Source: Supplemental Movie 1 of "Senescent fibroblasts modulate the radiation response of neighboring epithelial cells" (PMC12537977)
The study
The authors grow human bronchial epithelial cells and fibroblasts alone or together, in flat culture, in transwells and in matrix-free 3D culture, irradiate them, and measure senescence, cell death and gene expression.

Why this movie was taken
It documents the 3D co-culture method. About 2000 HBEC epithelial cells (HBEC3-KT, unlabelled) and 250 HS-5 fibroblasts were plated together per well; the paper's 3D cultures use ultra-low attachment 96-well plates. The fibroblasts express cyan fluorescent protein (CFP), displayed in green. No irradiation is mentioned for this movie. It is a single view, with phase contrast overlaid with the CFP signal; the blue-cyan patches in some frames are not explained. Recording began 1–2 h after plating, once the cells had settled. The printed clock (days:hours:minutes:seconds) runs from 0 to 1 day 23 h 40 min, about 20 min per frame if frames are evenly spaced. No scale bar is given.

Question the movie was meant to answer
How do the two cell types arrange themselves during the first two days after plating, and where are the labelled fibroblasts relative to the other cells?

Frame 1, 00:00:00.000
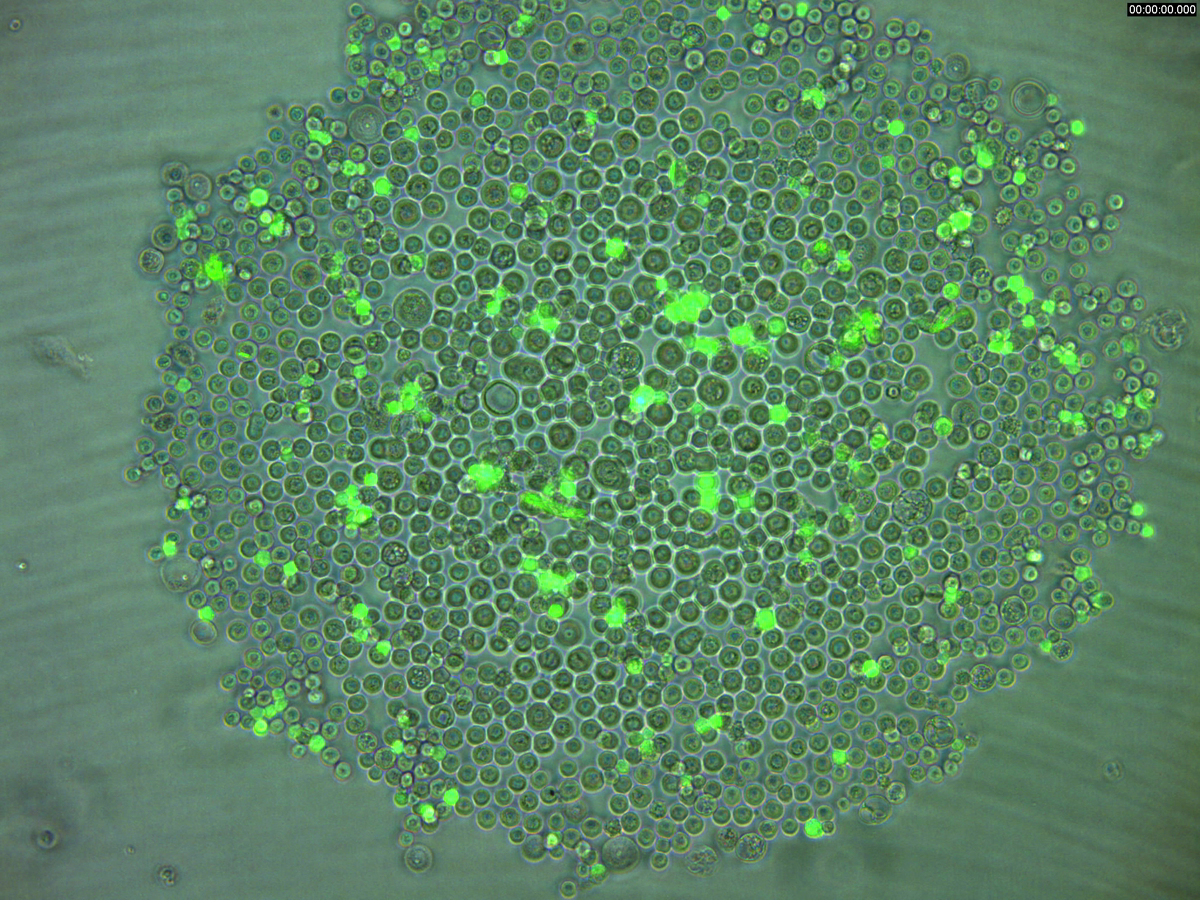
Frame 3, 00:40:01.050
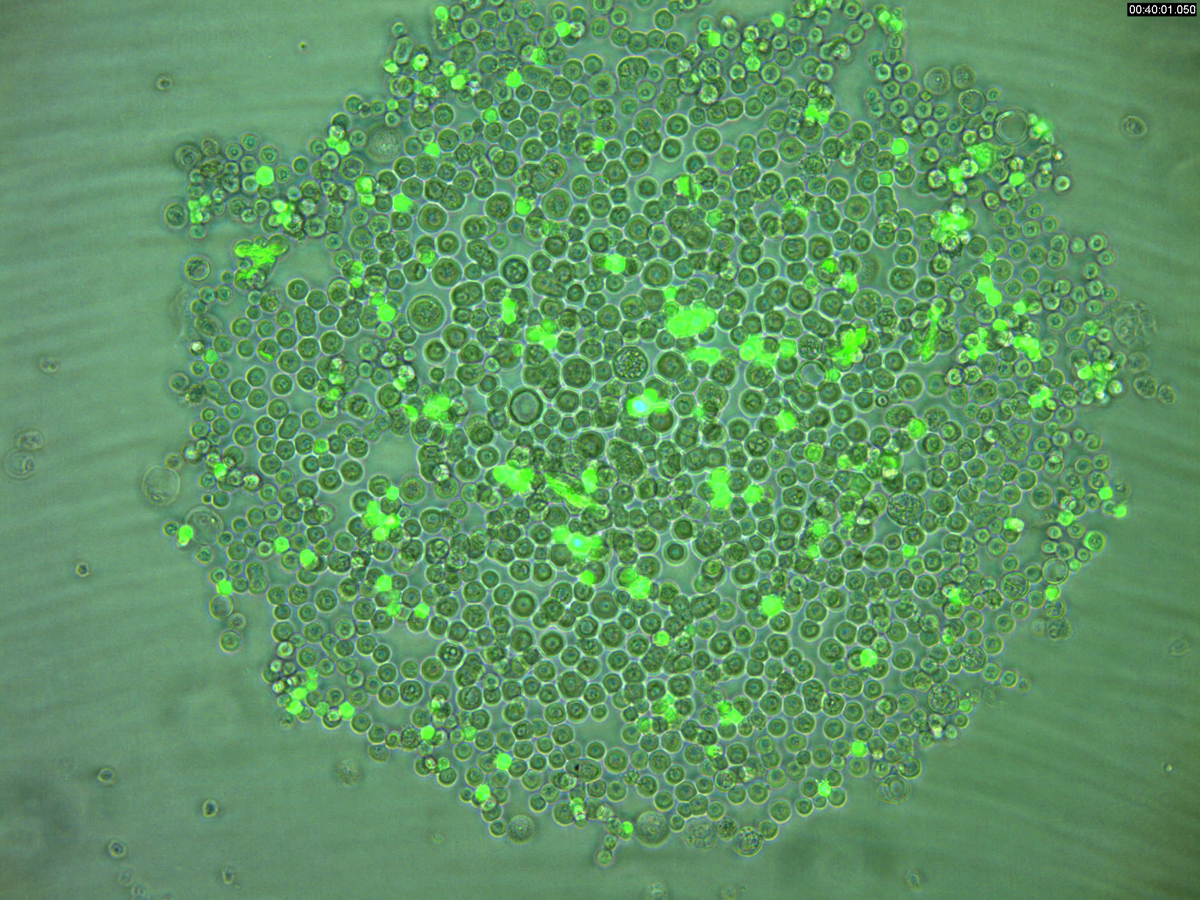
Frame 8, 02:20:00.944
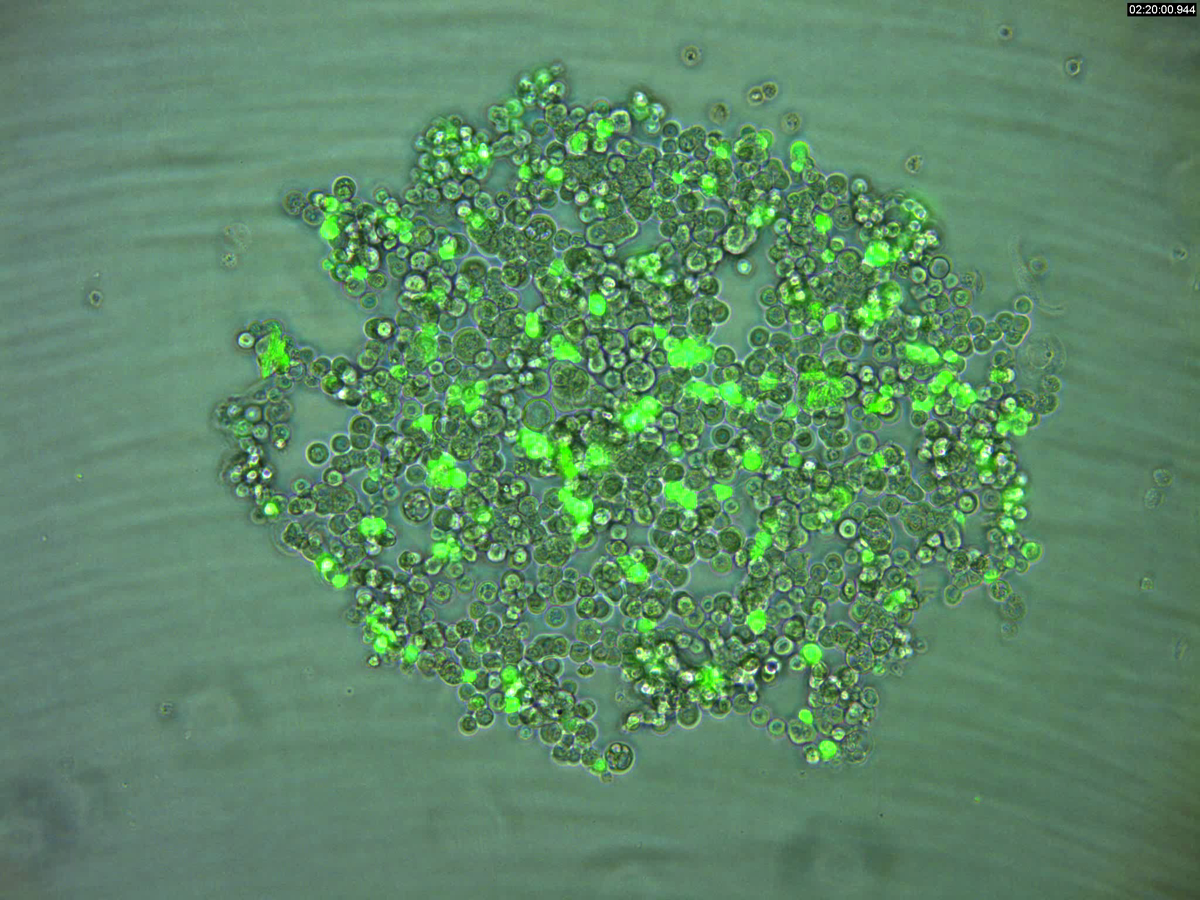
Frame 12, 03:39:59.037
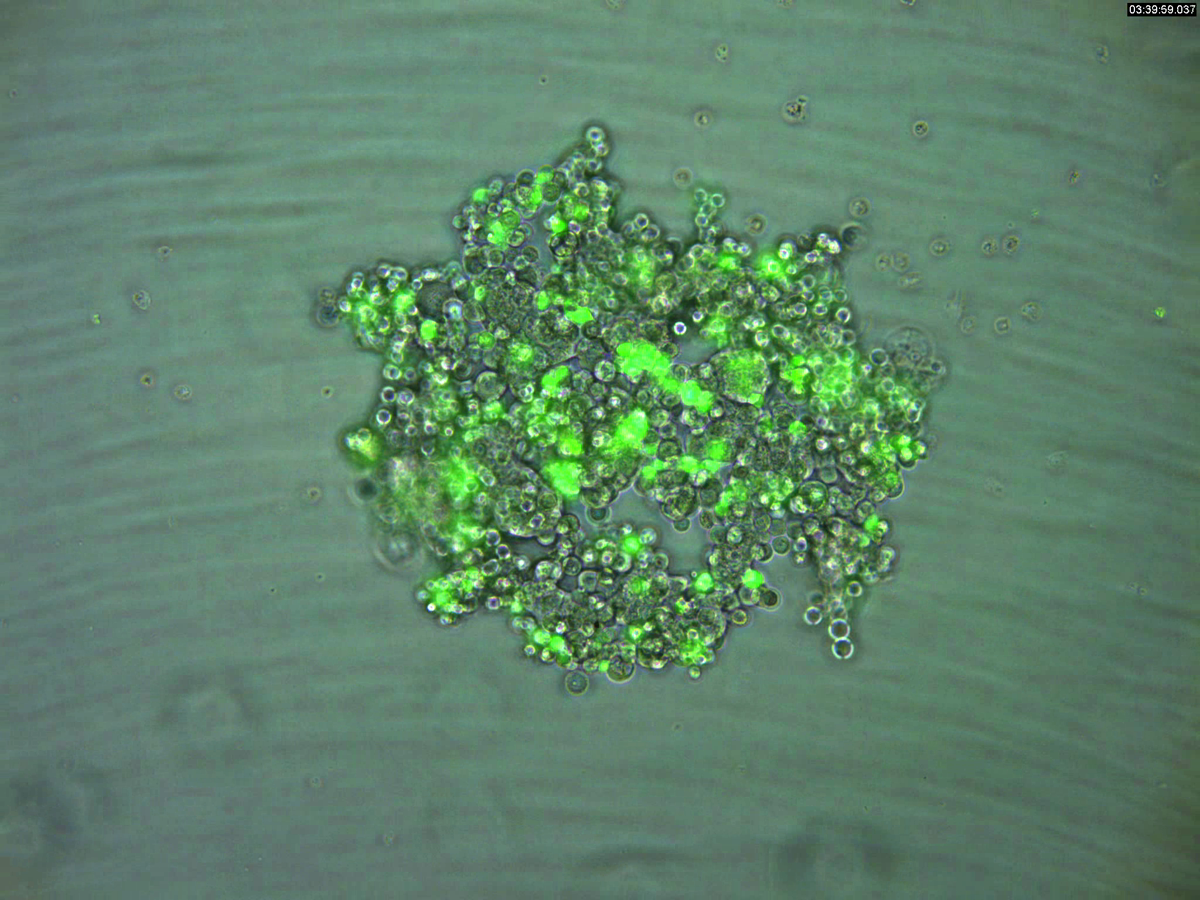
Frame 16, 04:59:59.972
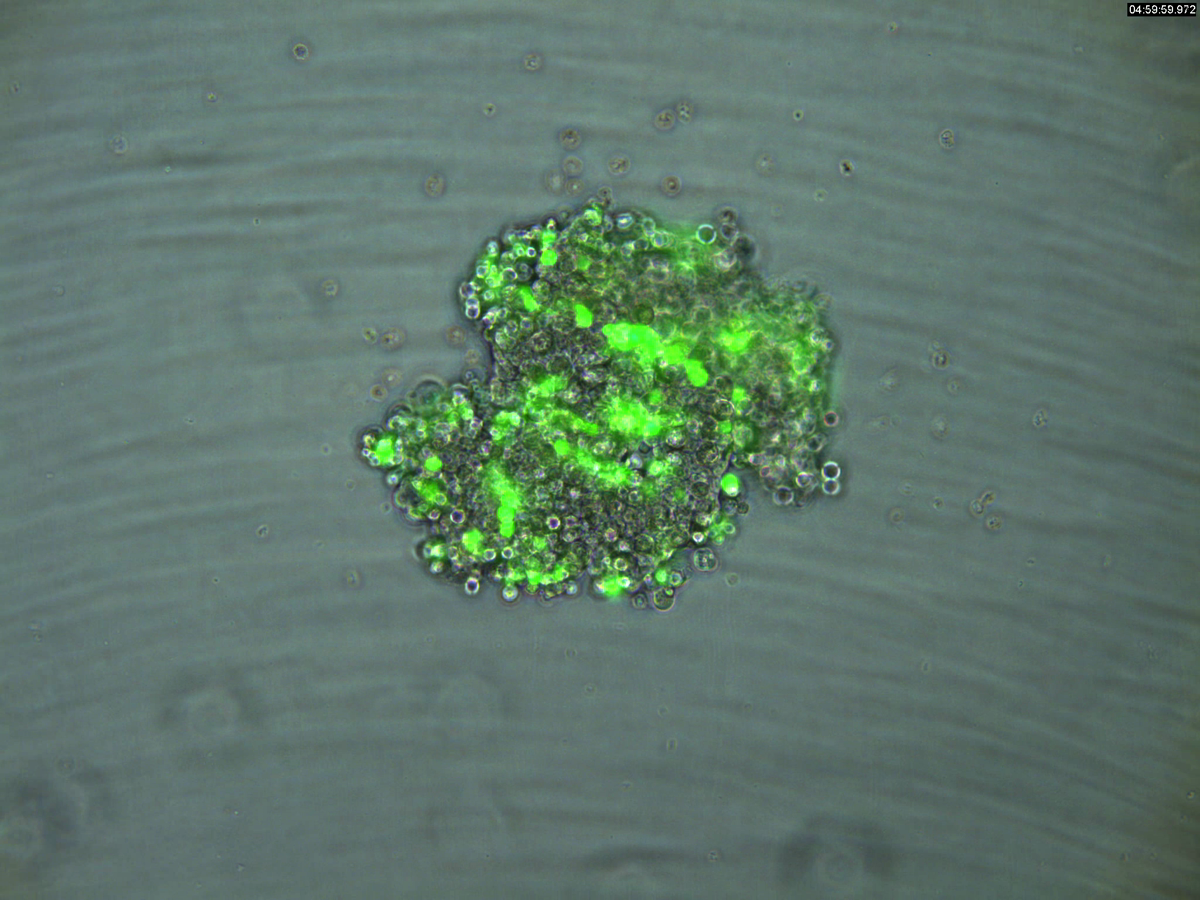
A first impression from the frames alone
A fibroblast clump from the raft centre, present at the start, appears to travel out and become one of the largest surface knobs. Seen: the biggest central CFP clump at the start can be followed as one bright object. It becomes the central band at frames 12-17, the upper clump at frames 21-45, the right-flank clump at frames 50-58 and the upper-right knob from about frame 65. So at least one surface knob was not a rim fibroblast left outside as the core shrank. Inference: it was either carried out as a cohesive group while the epithelium closed behind it, or it sat on the upper face of the raft throughout and was never inside. In the second case, apparent sorting would partly be failure to be engulfed. Notes 2-7 describe the stages but do not draw out this lineage or its consequence.

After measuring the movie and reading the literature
A central fibroblast clump becomes a surface knob
In one mixed ball of lung epithelial cells and fibroblasts, one fibroblast cluster near the middle of the starting cell layer can be followed for a day as it fuses with other clusters, including one already at the rim, and becomes a large surface knob; how it got to the rim is not settled.

Two tests needed for the strong reading cannot be run: there is no z-stack to show whether the clump was ever covered, and no second movie of knob formation from plating. A third, whether the clump rides on the epithelium, was run and came out against my first view.

What is seen. The largest clump near the middle of the settled raft was tracked forward to frame 64, backward to within 1 px of the same clump, and round trip from frame 60. A higher threshold carries it to frame 70 as the upper-right knob. The swap suggested for frames 45-50 does not happen. This is 1 of 5 knobs at frame 60; one other traces to an off-centre position and three cannot be traced.

The clump is a founder, not the whole knob. It fuses with a neighbouring chain at frames 10-11 and with a clump already on the rim at frame 33, so the knob has mixed central and rim origin. It is carried inward with the contracting raft, about 125 to 65 px from the centroid, then outward to about 121 px. At frames 20-32 about half of its approach to the edge is the edge retracting.

Was it ever inside? Probably not, but weakly so. It keeps a crisp edge while one other central clump loses more than half its contrast and dissolves into the core's glow. That control is a single clump placed by eye. An automated version lost 4 of 8 central components by frames 12-19, three of them still bright, so burial of others is not shown by it. The tracked clump itself dims a little.

How did it move? Untested. Co-motion with nearby texture was largely whole-spheroid drift. With drift removed, texture predicts its steps no better than the centroid does, and the clump gains about 80 px in x over the texture. That favours sliding or being pulled over pure rolling, but the texture may lie at another depth.

The paper shows the final arrangement of core and knobs but, in what I read, not this lineage. The closest opened work follows an internal cluster to the surface in ES-cell aggregates. What is left is one lineage in one spheroid and a caution: a surface knob here need not have been sorted out from within. Z-stacks with photoconverted central fibroblasts would decide it.

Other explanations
1. Carried out from inside as a cohesive group while the epithelium closed behind it: about 0.17. For: net shift from centre to rim, mild dimming. Against: it never blurs away as the one control clump does. One focal plane with saturated green cannot exclude a thin cover.
2. Exposed throughout but moved mainly by sliding or crawling over the epithelium, or pulled into the rim clump: this is a mechanism within the 'never engulfed' 0.6. For: about 80 px net gain in x over nearby texture, lasting join at frame 33. Against: texture patches may lie at another depth, and four frame pairs are missing from the sum.
3. Exposed throughout and moved mainly by rounding and rolling: also within the 0.6. For: edge retraction, y motion shared with texture. Against: the x result and the drift-subtracted residual.
4. Partly covered, or moving between exposed and covered: about 0.2; cannot be tested here.
5. Identity swap: about 0.03. Three tracks agree.
6. Display artefact: cannot make a continuous moving object; it does affect area and the blue-cyan patches.

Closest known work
Nearest opened: PMC7788919 (passages), mixed wild-type and E-cadherin-null mouse ES cells, with time-lapse of an internal cluster extending to the surface at about 40 h. Same: a cohesive patch ends at the surface of a mixed aggregate. Differs: there the cluster is described as internal first; here burial was not seen, and the cells are human fibroblasts and bronchial epithelium. Left as new: one traced lineage from settled raft to knob, with fusion to a rim clump.
PMC11464915 (opened, passages): fibroblasts and ovarian cancer cells seeded together in ultra-low attachment plates; fibroblasts slightly enriched in the core, the opposite arrangement.
PMC8389523 (abstract opening only): simulated sorting with domain coalescence.
PMC3925315 (abstract only): E-cadherin-null cells envelop wild-type cells in embryoid bodies.
PMC6589087 (abstract only): sorting by contact repulsion; fibroblasts were not repelled.

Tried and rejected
Riding on the epithelium: withdrawn as evidence after drift subtraction. Automated burial control over all central clumps: failed, 4 of 8 lost by frames 12-19 with most still bright. Tracing all knobs: 3 of 5 untraceable; the left-knob track has an implausible jump between frames 21 and 18. Fixed threshold beyond frame 64: haze bridges knobs; printed gradient there falls to 8.6-11.9 for the merged object, and is not used. Threshold-150 track beyond frame 70: jumps at 71. Small-patch templates: patches jumped onto one another. Gradient over contrast as a burial index: uninformative. Texture flow at frames 17-25: too few patches.

